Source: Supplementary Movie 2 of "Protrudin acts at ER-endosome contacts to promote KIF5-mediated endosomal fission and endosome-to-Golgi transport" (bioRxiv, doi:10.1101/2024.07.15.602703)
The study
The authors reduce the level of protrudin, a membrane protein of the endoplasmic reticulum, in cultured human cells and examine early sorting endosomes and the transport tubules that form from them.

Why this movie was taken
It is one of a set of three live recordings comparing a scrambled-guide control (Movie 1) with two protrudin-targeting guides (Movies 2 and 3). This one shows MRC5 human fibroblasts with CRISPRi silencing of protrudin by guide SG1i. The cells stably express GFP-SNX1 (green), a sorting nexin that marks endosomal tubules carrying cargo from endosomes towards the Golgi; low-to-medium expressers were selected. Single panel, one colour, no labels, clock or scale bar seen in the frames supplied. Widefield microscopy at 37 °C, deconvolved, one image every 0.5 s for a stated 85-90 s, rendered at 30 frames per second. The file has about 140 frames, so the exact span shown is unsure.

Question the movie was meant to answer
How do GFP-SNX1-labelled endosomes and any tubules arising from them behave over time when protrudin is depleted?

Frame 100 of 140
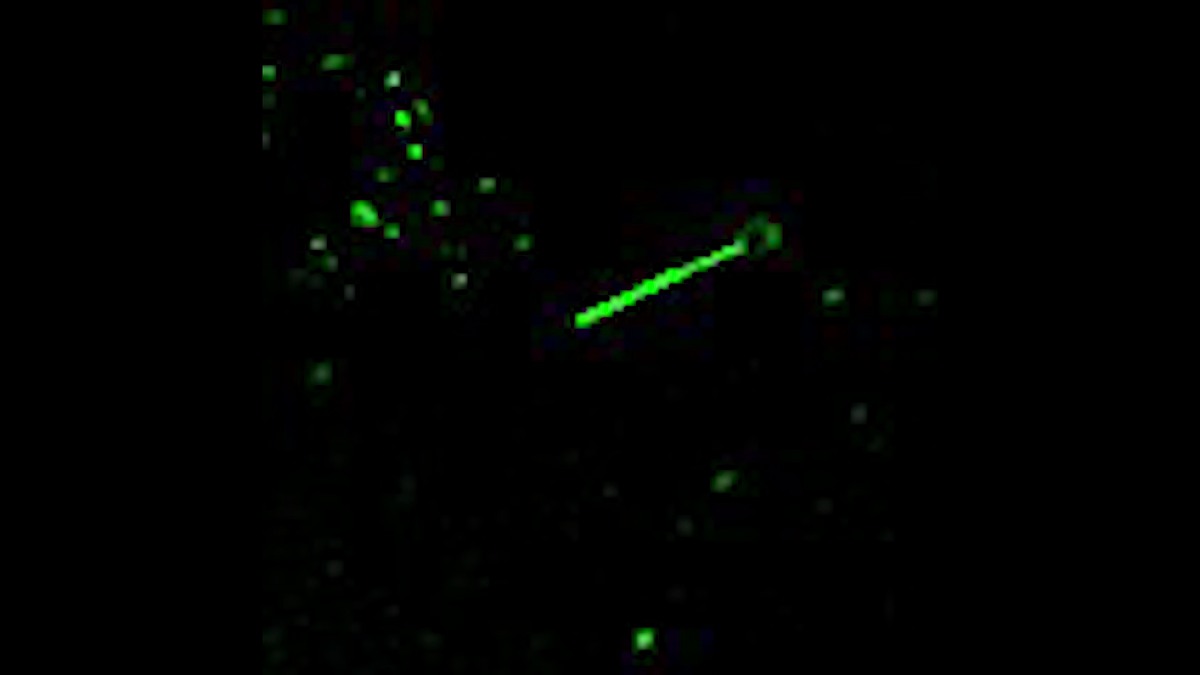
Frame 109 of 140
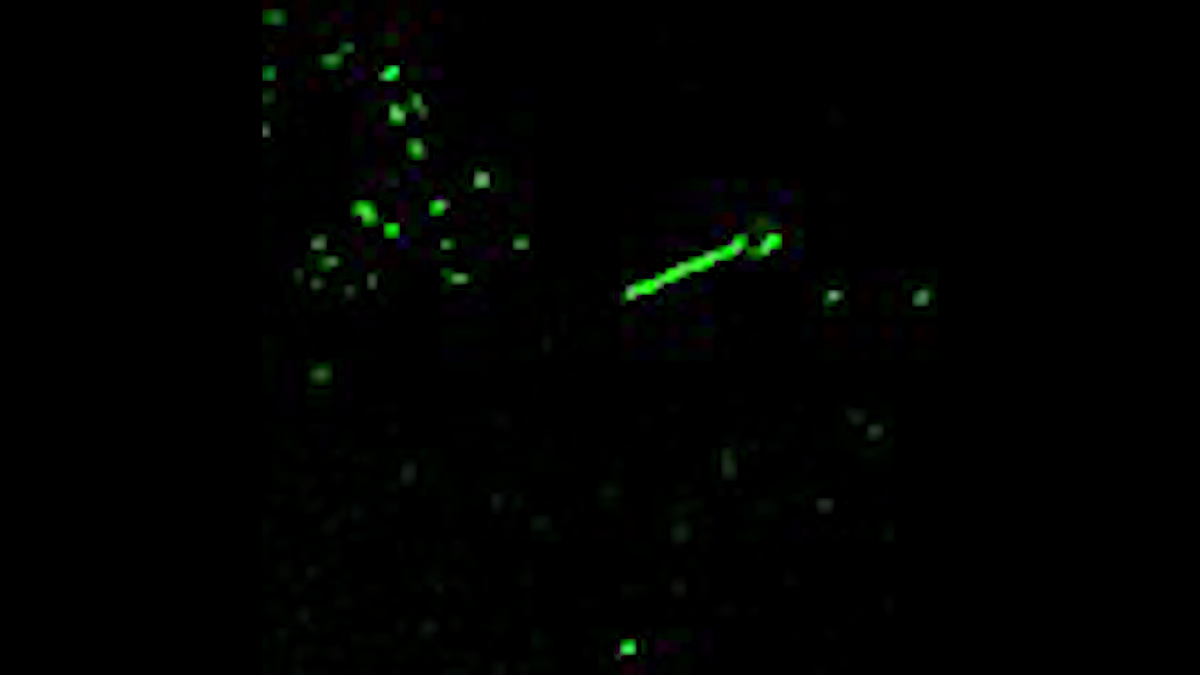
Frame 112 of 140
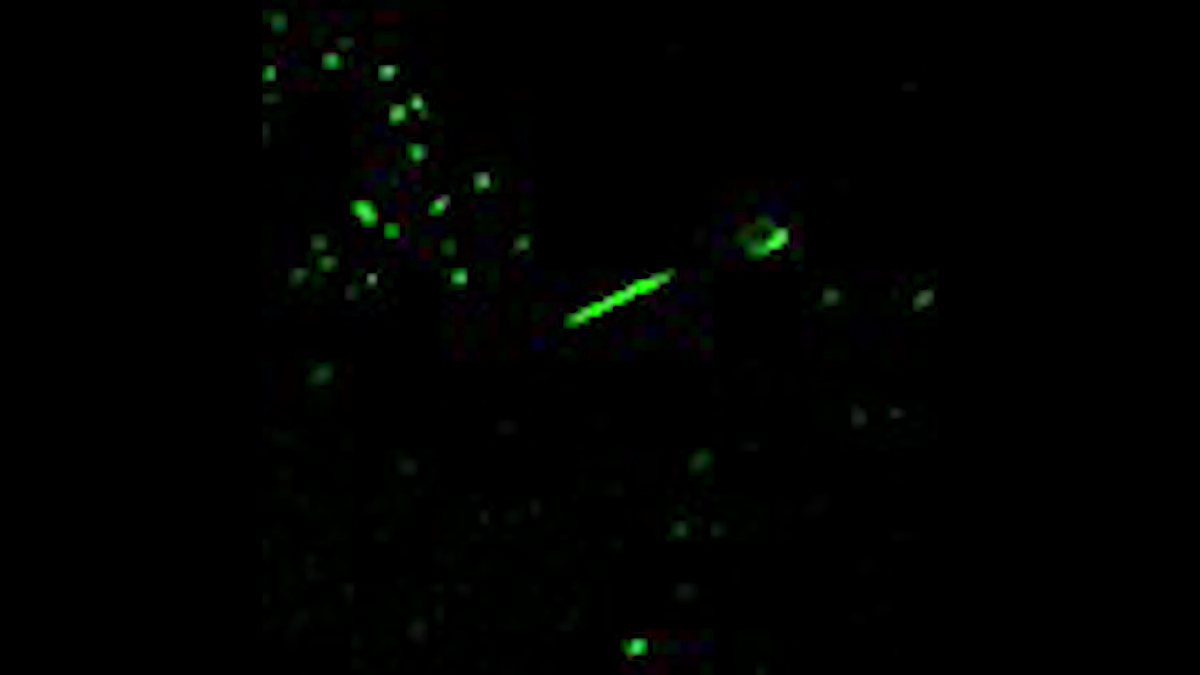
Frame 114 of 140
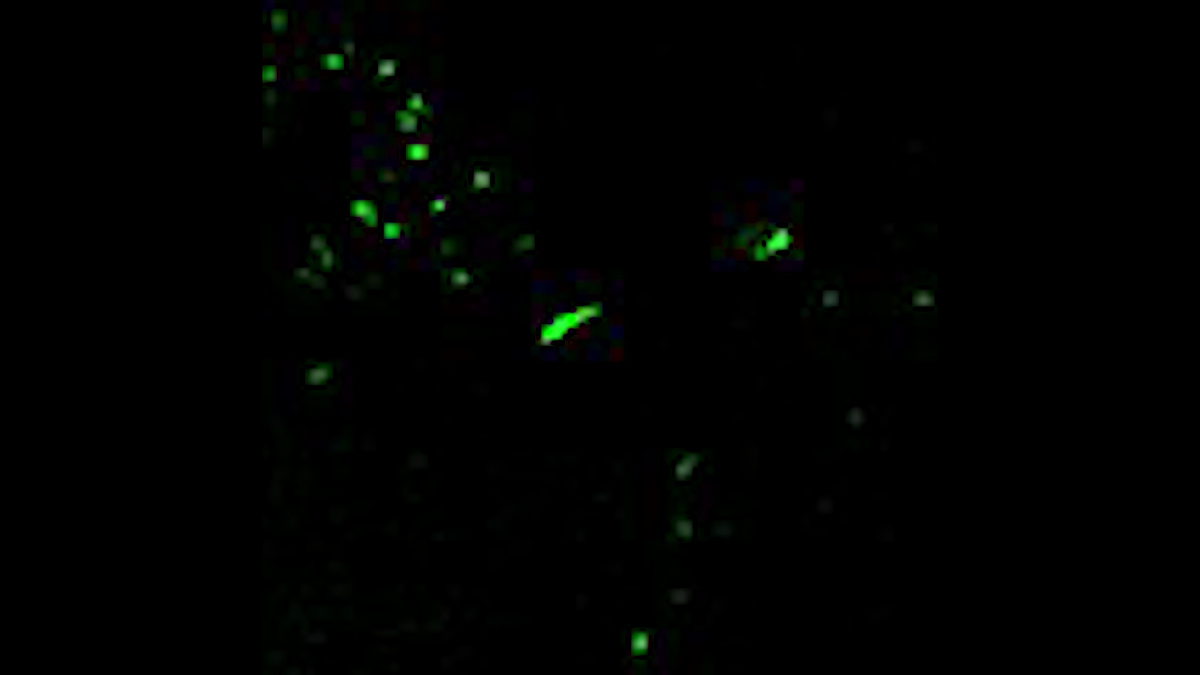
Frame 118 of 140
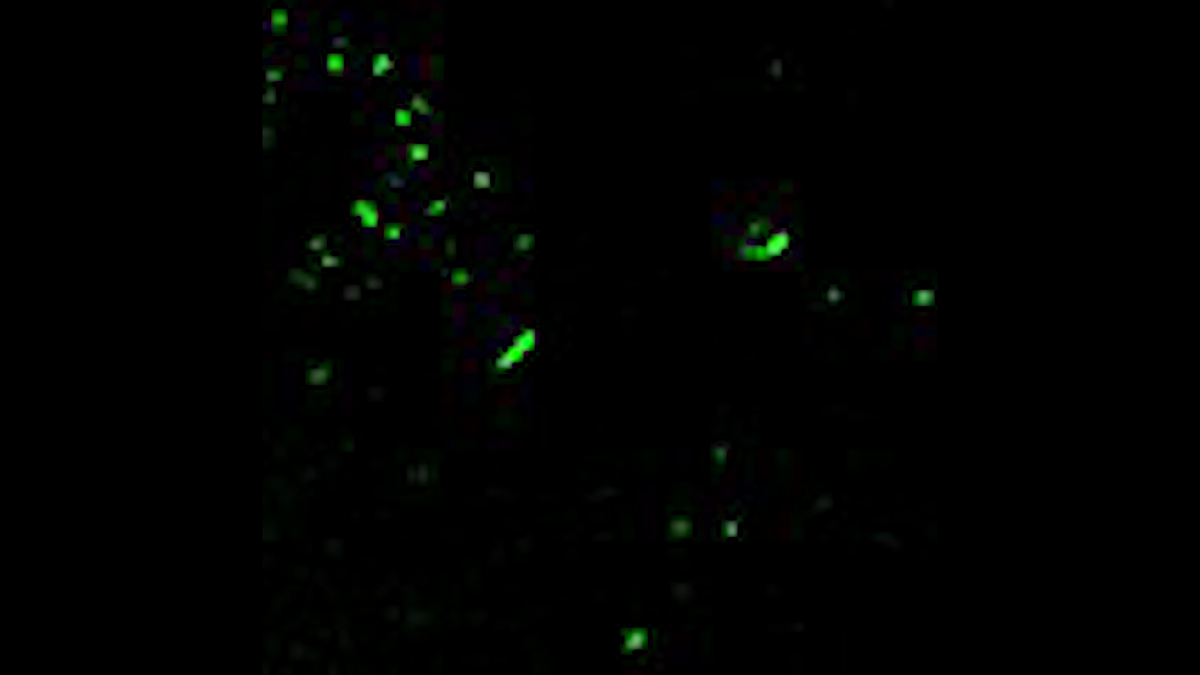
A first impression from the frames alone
The stalled tip speeds up as soon as the neck is cut, as if its motors were engaged but held back by the endosome. Frames: the tip barely moves from frame 104 to 109, then by frame 112 it has advanced by roughly two-fifths of the attached tubule's length, several times faster per frame than in most of the earlier growth. Inference: the stall reflects load from the anchored body, not absence of motors, so the neck was probably under pull when it broke. That makes this single event a natural unloading experiment on the motors. The tubule was well below its maximum length when cut, so length alone did not trigger scission.

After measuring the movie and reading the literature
Endosome tubule jumps forward as it breaks free
In one protrudin-depleted cell, a membrane tubule whose tip had been almost still for about 3 seconds moved off at roughly 1 micrometre per second as it broke from its endosome; this single event suggests, but does not prove, that it was being pulled when it broke.

The claim that stalled motors are released by fission cannot be tested here: it needs many aligned fissions, motor inhibition and a microtubule label. I scored two completed fissions across the movies, and one of the two shows a clear jump.

That one event is real. In the protrudin-silenced cell the tip of a long SNX1 tubule is almost still from frame 104 to 109. The neck is present at 109 and open at 110, and the tip then advances 12, 30, 19 and 19 px per frame. No attached interval exceeds 13 px, and the best three total 27 px against 62 px across the break. With the scale bar of Fig 2D this is about 1 um/s, or some 20% less if the file spans the stated 85-90 s. Of the earlier pauses in this tubule, none was followed by a comparable advance. Drift, threshold and repeated frames do not explain it.

Two things suggest pull at the neck. The attached tip had twice snapped back, by 55 and 65 px. After the break the tubule first moved with its length kept, and only then shortened from the rear. A third sign, backward movement of the parent, did not stand up: it shrinks to 1-5 px depending on threshold, close to the event-free maximum, with a sideways shift of similar size.

Several results go against the stronger reading. The stall follows directly on a slip, so motors may have let go and re-engaged just before the break. In Movie 3 a resting tubule jumps about 24 px in one frame while still attached, so such a jump does not require separation; attached growth there reaches 17 px per frame. The control fission gives a slow advance, a fast run only some 9 s later, and no parent shift. The burst itself fades by frame 116 before a second run. No progressive neck thinning is seen.

The length remark holds: the tubule was cut at about 70% of its longest extent.

The paper plots duration only and draws the tug-of-war as a model; its fixed-cell data show that long tubules need microtubules and dynein. The same laboratory had already followed GFP-SNX1 tubules to fission or collapse in MRC5 cells, and pulling as a cause of scission is in print. What remains new is the frame-by-frame speed across the break in one tubule.

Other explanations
1. Re-engagement (about 25%): motors let go at the frame 100-102 slip and re-attached near frame 109; the new tug broke the neck and the jump is the restart. For: the stall directly follows a slip; in Movie 3 a pause is followed by a jump while the neck is still joined, so speed can rise before separation. Against: no other pause in the Movie 2 tubule ended in a comparable jump. The frame interval cannot order tug and break.
2. Passive recoil towards an unlabelled anchor ahead of the labelled tip (about 10%). For: tip speed decays from 30 to 5 px per frame by frame 116. Against: length kept for two intervals, centroid still moving 17-32 px per frame to frame 115, then a second run up to 43 px per frame.
3. Local obstacle or track crossing (about 8%). For: the tip plateaus near x 541 at frames 84-89 and the freed carrier slows near the same x at 114-116. Against: y differs by about 25 px, and the pre-fission stall is at x about 622.
4. Tracking, drift or timing artefact, or loss of the neck from focus (2%): thresholds agree, puncta steady, frames regular, fragment leaves for good.
Parent recoil as independent proof of tension: not established. The 8-frame shift is 4.5-4.6 px at thresholds 30-70 (rank 3 of 124, event-free maximum 3.9-4.1), only 1.1 px at threshold 20 (rank 26), and the ring moves sideways by about 4-8 px at the same time.

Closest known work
NEAREST OPENED: PMC5412567 (Allison 2017, passages opened). GFP-SNX1 tubules live in MRC5 cells, tip tracked in stills, tubule length, duration and fate (fission at base, elsewhere, or collapse) measured; spastin loss delays fission and raises collapse. Same marker, cell type and kind of event. Left as new: frame-by-frame tip speed across the break, in one tubule; no such measurement was found in the passages read.
PMC5576516 (passages opened): pulled BAR-scaffolded tubes break under rising force, including motor pulling in vitro. Same physical idea; different coat and setting; no post-scission tip speed found in passages read.
PMC2714578 (passages opened): p150glued loss leaves long, static SNX1 tubules; longitudinal force proposed to assist fission.
PMC7156633 (passages opened): Kif5b and microtubules needed for tubule detachment in dendritic cells.
PMC11188082 (passages opened): opposed motor adaptors extend and retract lysosomal tubules.
PMC9303997 and PMC4021352: search openings only, not opened.
From memory, not tested: Skjeldal 2012, not returned by the search.

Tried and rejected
Parent recoil: my first measure (6.8 px, rank 2 of 133) did not hold up. With 8-frame windows and other thresholds it is 1.1-4.6 px, near the event-free maximum, and the ring also moves sideways; it is kept only as weak support. Ring centroid: rejected, window includes the tubule base. Control movie parent edge: no shift, -97.5 before and after. Neck thinning before the break: not seen; neck minimum is often lower at 76-101 (34-98) than at 102-109 (79-116). Fluorescence conservation: sum falls 285k to 144k on rounding; saturation prevents use. Puncta beside the ring at frames 12-20: too faint to score as fissions. Movie 3 tracker steps at 13-15 and around 46-56: components merge or break, not used. Drift, spliced frames, threshold choice: excluded.

